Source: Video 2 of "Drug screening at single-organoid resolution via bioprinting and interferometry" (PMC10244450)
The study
The authors bioprint human breast cancer cell lines in thin layers of Matrigel in 96-well glass-bottom plates, let them form 3D clusters (organoids) for three days, add drugs, and follow the mass of single organoids by high-speed live cell interferometry, a label-free phase imaging method.

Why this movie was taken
It shows the vehicle control (1% DMSO, no drug) for BT-474, a HER2-expressing breast cancer line. There is no dye or fluorescent marker. The phase shift of transmitted light is converted to dry mass per area; colour gives this density from 0 (dark blue) through pale yellow to 6 pg/µm² (dark red), as on the bar at right. One panel, one field, 40× objective, a single focal plane, so objects out of focus are not measured reliably. Clock in hours, taken to be time after treatment, from 6.17 h to 48.02 h; typical imaging interval in the study about 10 min. Scale bar 20 µm.

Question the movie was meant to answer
Without drug, how do the size, mass density and position of individual organoids behave over time, and do organoids in one field behave alike?

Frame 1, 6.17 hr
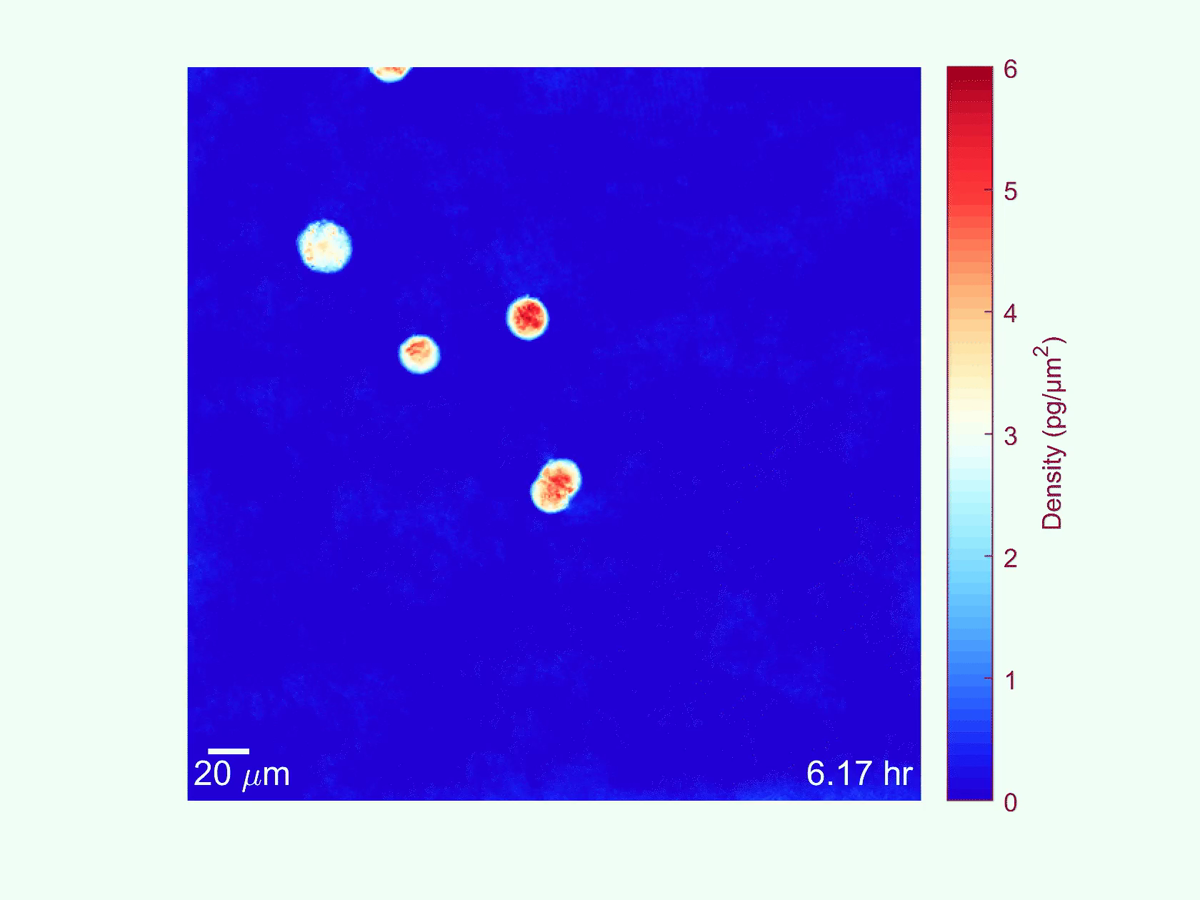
These are BT-474 cells, HER2-amplified luminal breast cancer cells, growing as small clusters in Matrigel. Excess HER2 signals through PI3K–AKT and MAPK to drive protein synthesis and division, while E-cadherin is known to hold luminal cells together and the gel supplies laminin and integrin contacts. Most dry mass is protein, so the integrated phase signal reports the balance between biosynthesis and loss. With vehicle only, the movie asks how that balance runs without drug, and whether neighbours share it.

Three days after printing, the organoids are still tiny and well separated. Four lie fully in the field and one is cut by its edge. Two are compact and round, about 20 µm across, so each is probably one to a few cells. A third has two lobes joined at a cleft, which fits a recent division or two adhering cells; one frame cannot tell which.

They already differ. One small sphere exceeds 5 pg/µm² at its centre, while the widest organoid, about 26 µm, reaches only about 3. Density here is summed through thickness, so a wider sphere of equal concentration should read higher. That organoid is therefore probably flatter, more hydrated or hollow, unless it lies out of focus. Smooth outlines show no spreading or invasion.

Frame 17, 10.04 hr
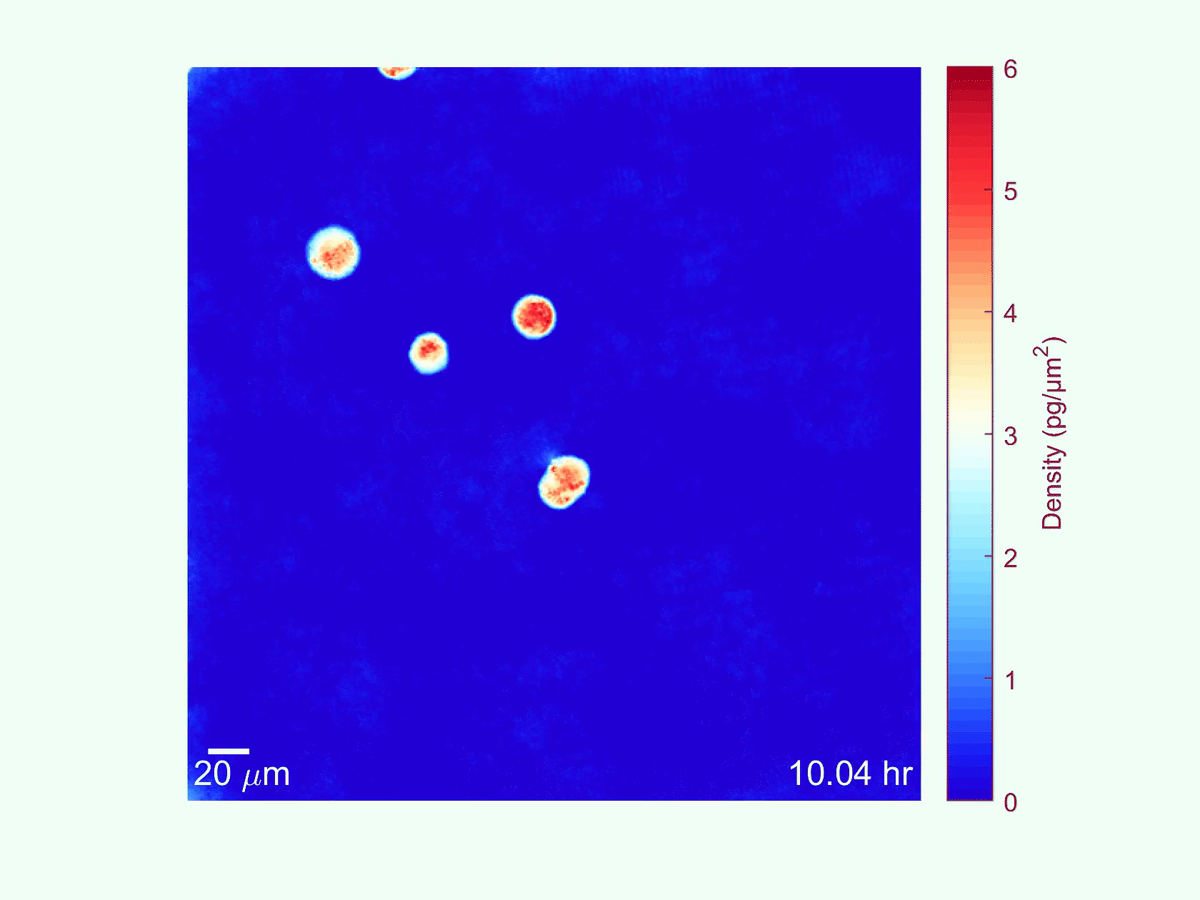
The organoids are slowly gaining or holding mass: over nearly four hours none divides, fragments or invades, as expected of slowly cycling BT-474 cells (doubling takes days in culture). The densest sphere stays above 5 pg/µm² and widens slightly, from about 20.6 to 21.4 µm, a step small enough to need later confirmation. The two-lobed organoid keeps its cleft, so its lobes stay adherent; a division just before filming is neither shown nor excluded.

The widest organoid changes most. Its interior rises from about 3 to 4 pg/µm² and its dense part becomes off-centre, while its diameter hardly changes. Part of that rise came within the first 45 minutes, too fast for biosynthesis alone, so cells or a nucleus rearranging, or better focus, must contribute; this weakens my reading of it as flat or hollow. From about 8 h it also travels, nearly 4 µm relative to its neighbours by 10.04 h, with its denser side facing roughly forward. Slow motility or local gel yielding could do this; the shift shared by all the organoids is stage or gel drift.

The smallest organoid keeps an off-centre dense patch, and from about 8 h its smooth outline starts to raise small bumps that come and go, which would fit early blebbing.

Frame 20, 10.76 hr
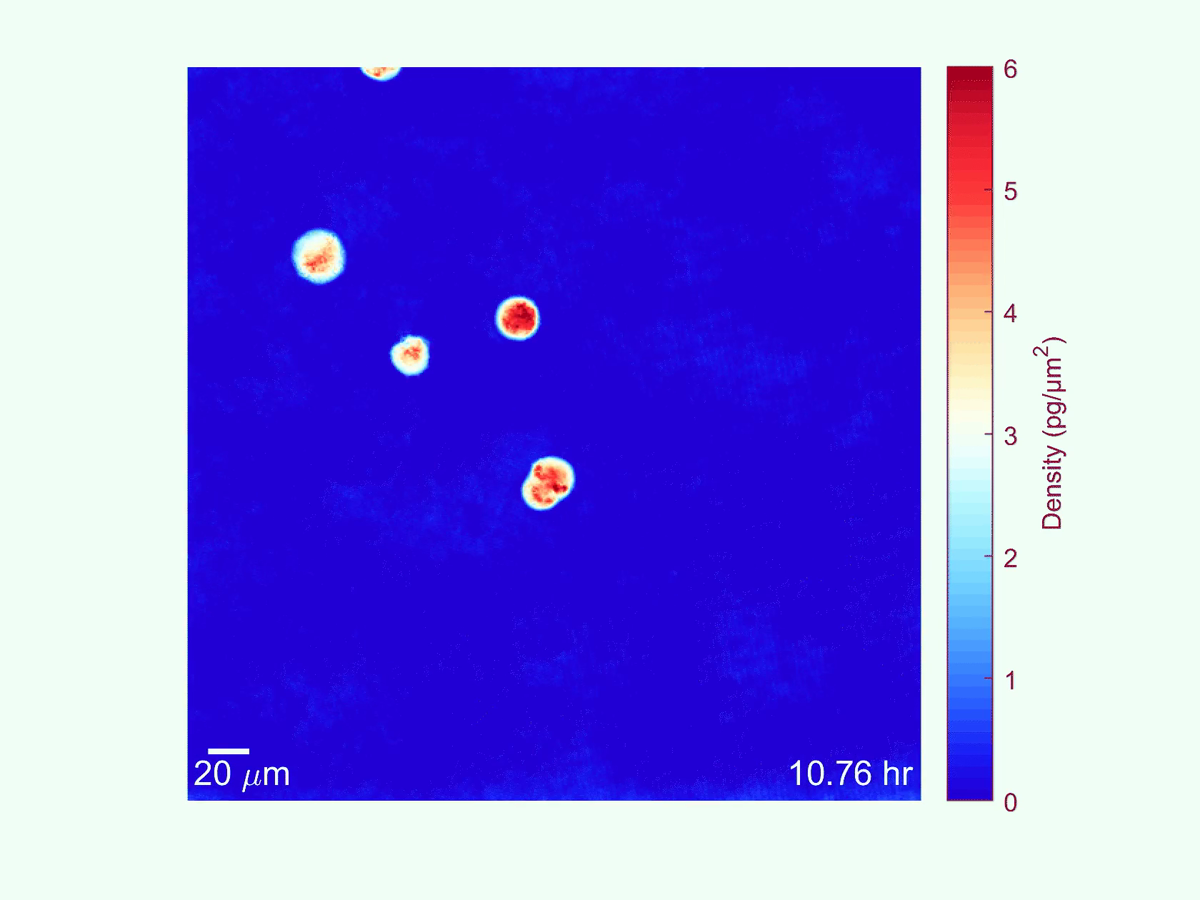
The organoids are redistributing their mass rather than measurably growing, and they do so differently. In the last frame the densest sphere's centre jumps from about 5 to above 5.5 pg/µm², and the two-lobed organoid gains dense spots beside a clearer cleft. The smallest organoid's dense patch weakens, and the widest organoid's interior pales slightly, with no obvious change in any diameter. Cells that take days to double should add only about 1% of their mass in 43 minutes, so these shifts probably reflect cells, nuclei or organelles realigning along the light path. A small focus change could also push organoids at different depths in opposite directions.

The smallest organoid's outline becomes more uneven, with small bumps that change place around its edge. Brief blebbing, where actomyosin pressure lifts membrane off the cortex, would fit. Blebs can accompany division, motility or early death; with most of its mass retained, none is established.

The widest organoid keeps travelling, a further 1.3 µm or so relative to the densest sphere, or close to 2 µm per hour, at the same pace and in much the same direction as before. A steady course suggests persistent motility more than random jostling, though a yielding gel isn't excluded.

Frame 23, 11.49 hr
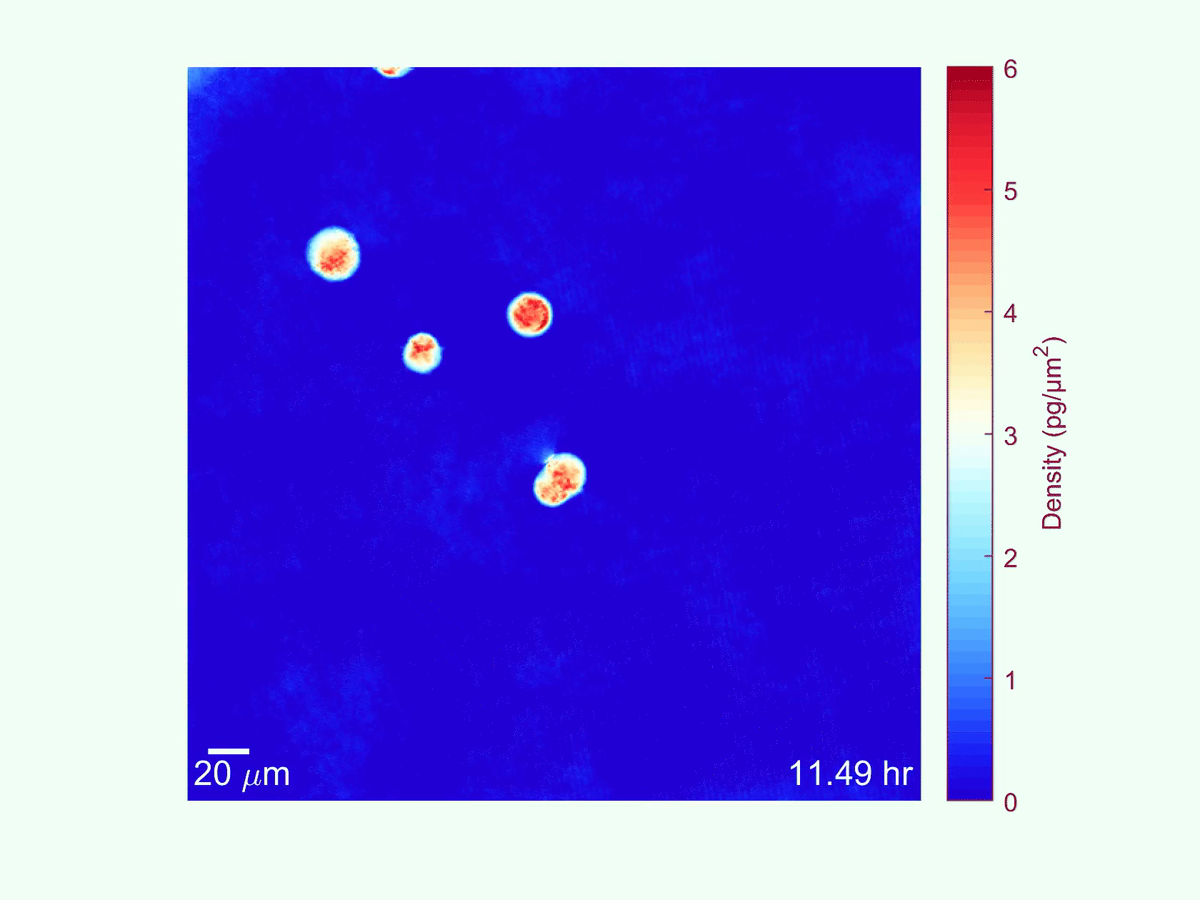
The smallest organoid keeps remodelling its surface, then rounds up. Its bumps shift around the edge until 11.24 h; by 11.49 h the outline is smoother, with only a slight bump left, and its dense patch has risen from about 4 to 5 pg/µm². This fits reversible blebbing, in which cortical actin reassembles under the lifted membrane and myosin pulls it back. Rounding would thicken the centre without adding mass. Recovery makes early death less likely, though a later relapse isn't excluded.

The densest sphere slips back toward 5 pg/µm², so its earlier peak was a fluctuation rather than lasting accumulation. The widest organoid regains its off-centre dense region and travels another 1.5 µm or so toward its neighbours, so its slow migration persists at about 2 µm per hour.

The two-lobed organoid falls from local peaks above 5 to mostly 4–4.5 pg/µm², and from 11.00 h a faint fan stays attached beside its cleft. This could be a thin protrusion or released material, but a phase-reconstruction error at the steep edge is equally plausible. Its lobes stay joined, and no organoid visibly divides.

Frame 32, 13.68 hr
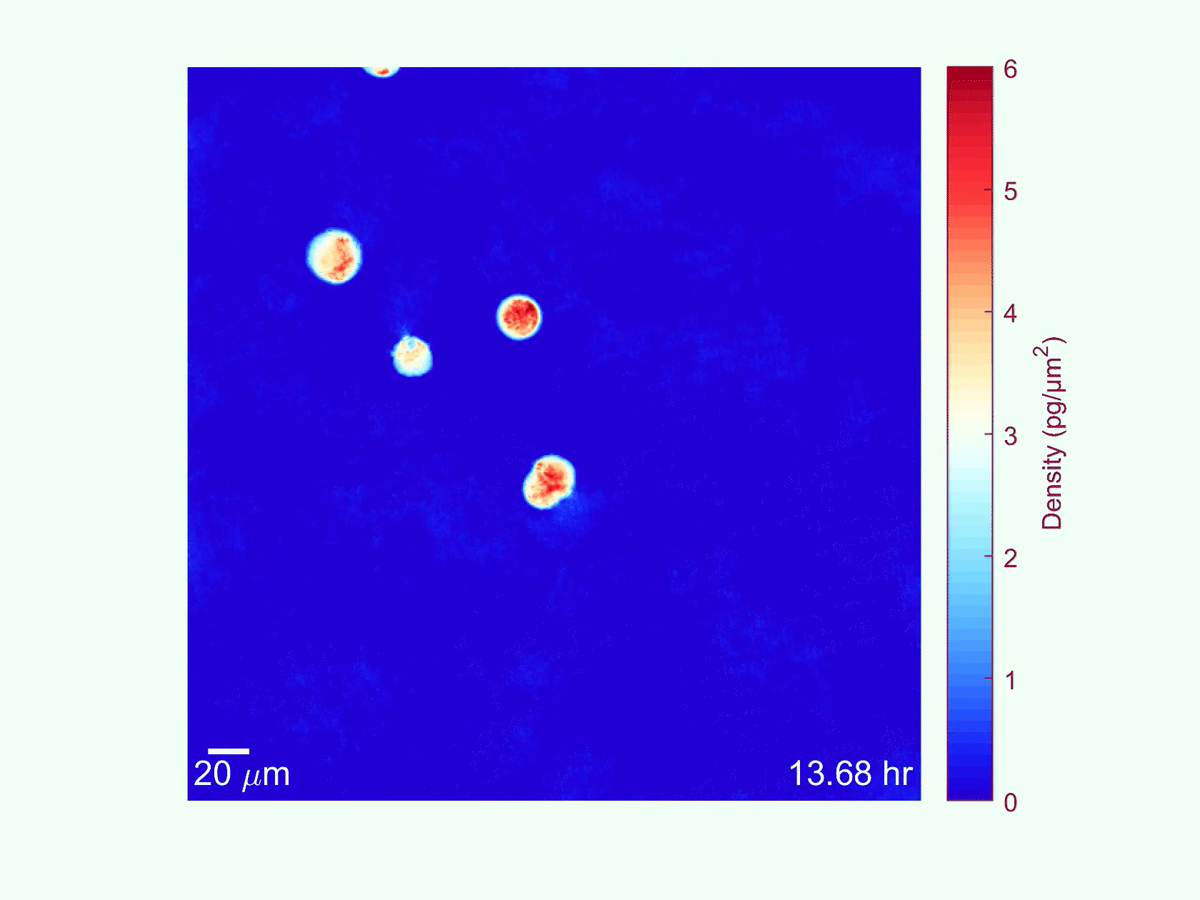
The widest organoid is migrating, and this is its fastest stretch: it covers nearly 6 µm relative to its neighbours in 2.2 hours, about 2.6 µm per hour, heading toward the densest sphere. Its dense side lies toward the direction of travel and swings gradually, by roughly 30°, as the course itself bends, while the outline stays round. So the interior is probably reorienting with the cell's front–rear axis rather than spinning as an acinus does. Integrin traction on laminin, driven by actomyosin, is the likely motor, but no protrusion is visible and local gel yielding remains possible. The other organoids keep their mutual spacing, so this is not field drift.

The smallest organoid stays bumpy. Its dense patch falls unevenly, and at 13.68 h it is pale, about 3–3.5 pg/µm², with a faint fringe at its edge. Total projected mass drops by under 10% at nearly unchanged diameter, so defocus or phase error is likelier than a membrane leak, which one frame cannot exclude.

The densest sphere remains at 5–5.5 pg/µm², and the two-lobed organoid regains peaks near 5. Its earlier fan disappeared and a faint haze now lies on the opposite side, making phase error likelier than a protrusion.

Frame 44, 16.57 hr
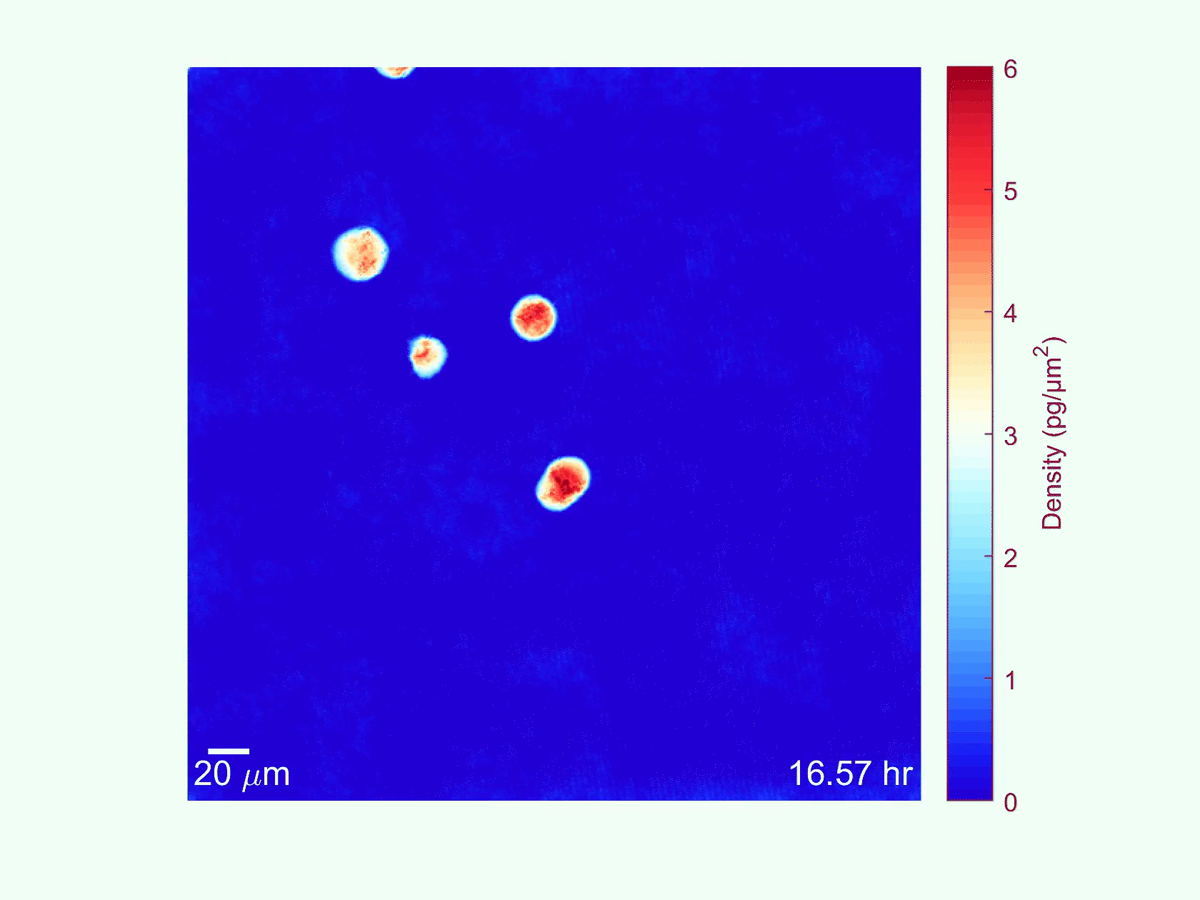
The two-lobed organoid is concentrating its mass centrally. Its cleft grows somewhat shallower and the outline a smoother oblong, and peaks near 5 pg/µm² give way to a broad centre above 5.5. The rise starts mainly in one lobe by 15.13 h and later spans the junction. The outline does not shrink, staying about 29 by 22 µm, so true compaction is not established. In other epithelia, E-cadherin and actomyosin widen cell contacts this way, stacking mass along the light path; turning of the lobes or refocusing could also contribute, and slow growth adds a few percent.

The widest organoid travels steadily about 6 µm relative to its neighbours over 2.9 hours, mainly toward the densest sphere, without visible protrusions. Its dense region fades and returns but keeps facing roughly the way it moves, as a cell polarised front to rear would show. Integrin-based traction is possible, as is local gel deformation.

The smallest organoid regains a patch near 5 pg/µm² by 14.16 h, while small bumps keep coming and going. Such fast recovery argues against leakage or death, favouring rearrangement or measurement error. The densest sphere stays near 5–5.5.

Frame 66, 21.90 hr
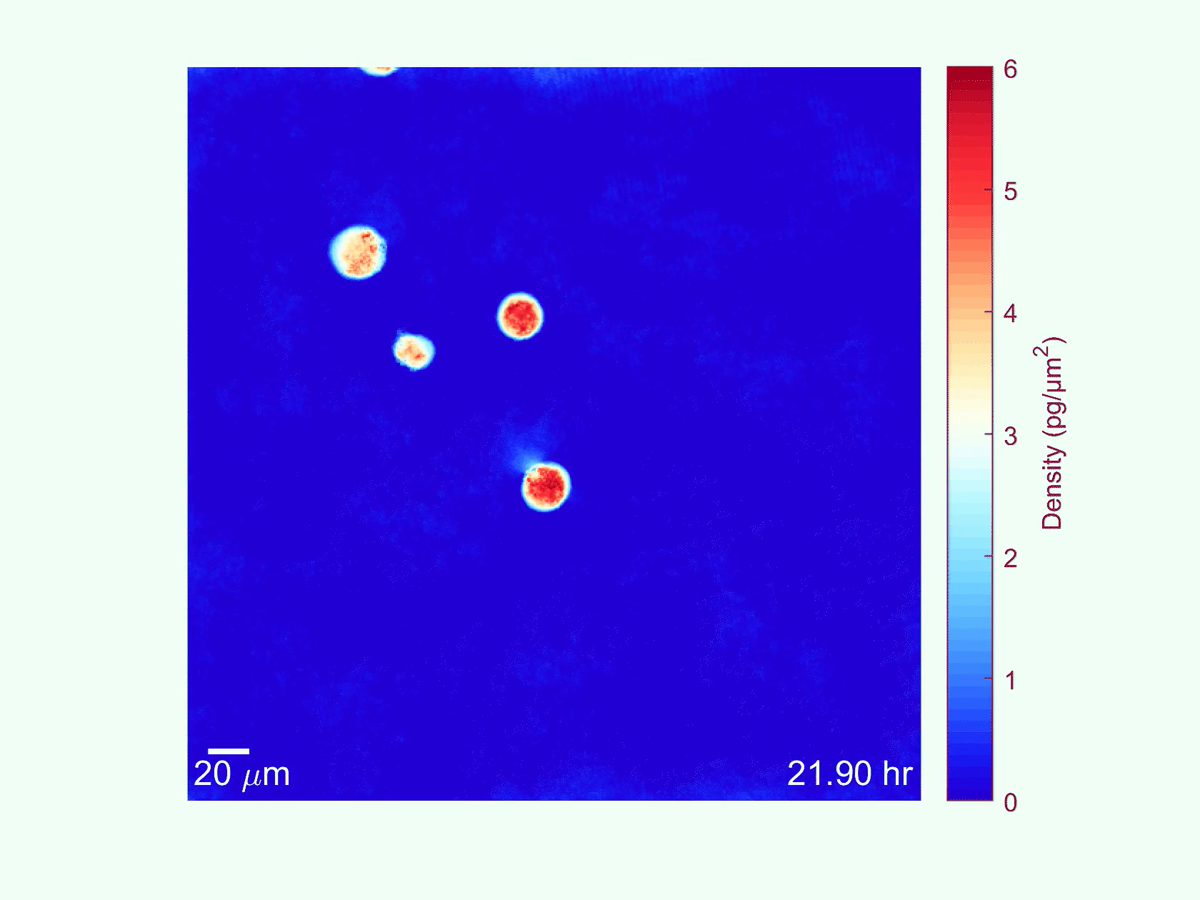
The two-lobed organoid probably turns end-on, hiding one lobe behind the other. It shortens little until about 20.4 h, then its length falls from about 28 to under 25 µm by 21.90 h while its width stays near 24 µm and its total projected mass is steady. Its core average rises meanwhile from about 4.3 to roughly 5 pg/µm², with the centre near the top of the scale at 21.66 h. A doublet tipping its long axis toward the light path should do exactly this. Compaction by E-cadherin adhesion and actomyosin tension, as in other epithelial aggregates, should have widened the short axis, so it fits less well, though some may occur. The faint fan switches sides and then strengthens beside a small notch, so phase error remains likelier than shed material.

The widest organoid moves another 6 µm or so relative to its neighbours, at roughly half its earlier speed, and has nearly stopped by about 21 h, still without visible protrusions. The smallest keeps forming and losing bumps, its patch fluctuating around 4–5 pg/µm²; such persistent, reversible activity fits blebbing without collapse. The densest sphere and the widest organoid each widen by about 0.4 µm, consistent with slow growth. No organoid visibly divides.

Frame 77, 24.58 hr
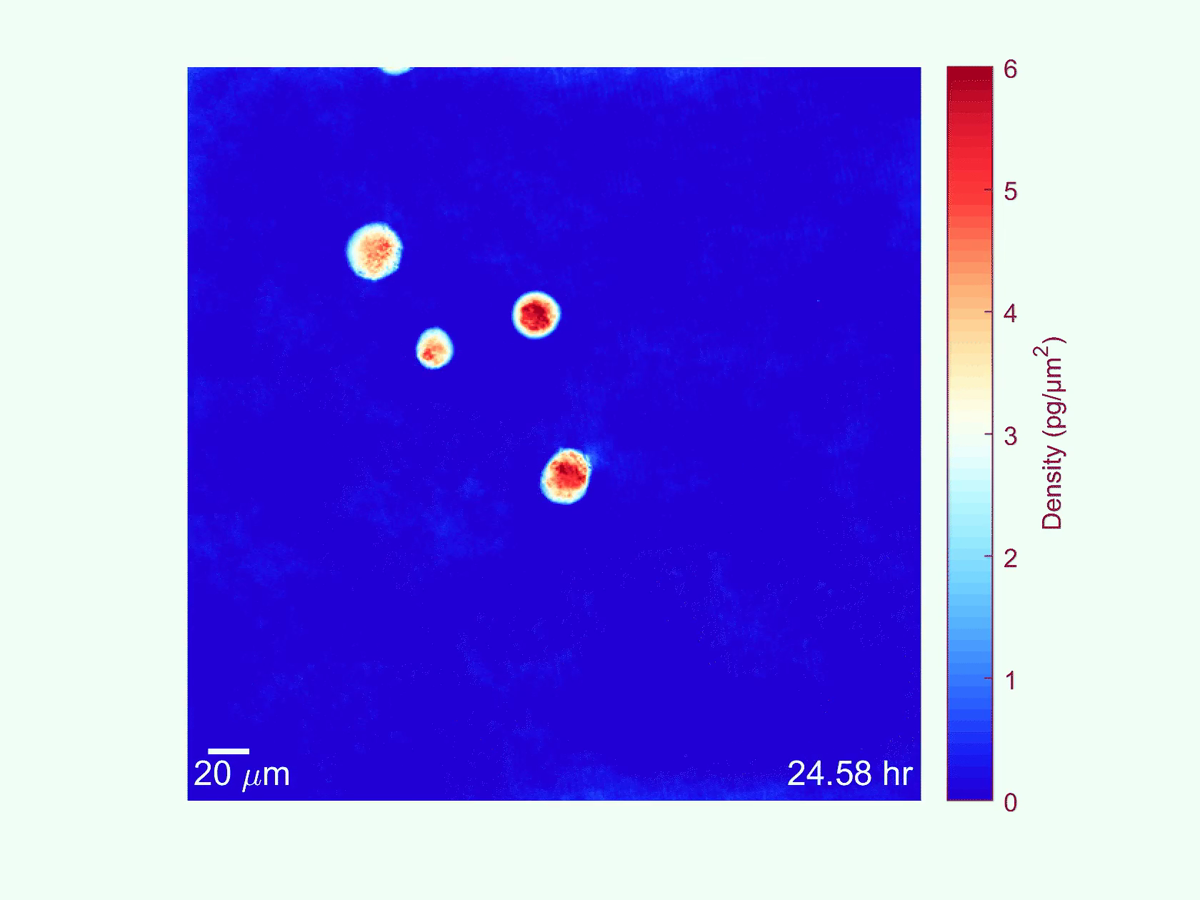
The formerly two-lobed organoid comes back into side view. It stays round until about 23 h, then lengthens into an oval, roughly 23 by 28 µm, along nearly its former axis, and shifts about 4 µm toward the densest sphere. Regaining length at almost unchanged width and mass supports the end-on reading: the doublet probably tipped and then rolled back. Its mass is polarised, with a dense end above 5 pg/µm² and a paler opposite end, so cells sliding past one another under actomyosin tension could contribute. Without a new cleft, division isn't shown. Its brief paling at 23.13 h, with a ragged edge and strong fan, reverses within half an hour, so phase error is likelier than mass loss.

The widest organoid has stopped travelling relative to the densest sphere, so its migration was a transient episode. The smallest still raises and loses bumps, including a pointed one at 24.09 h that is gone by 24.58 h, consistent with continued blebbing. The densest sphere remains round and smooth, its core now slightly denser.

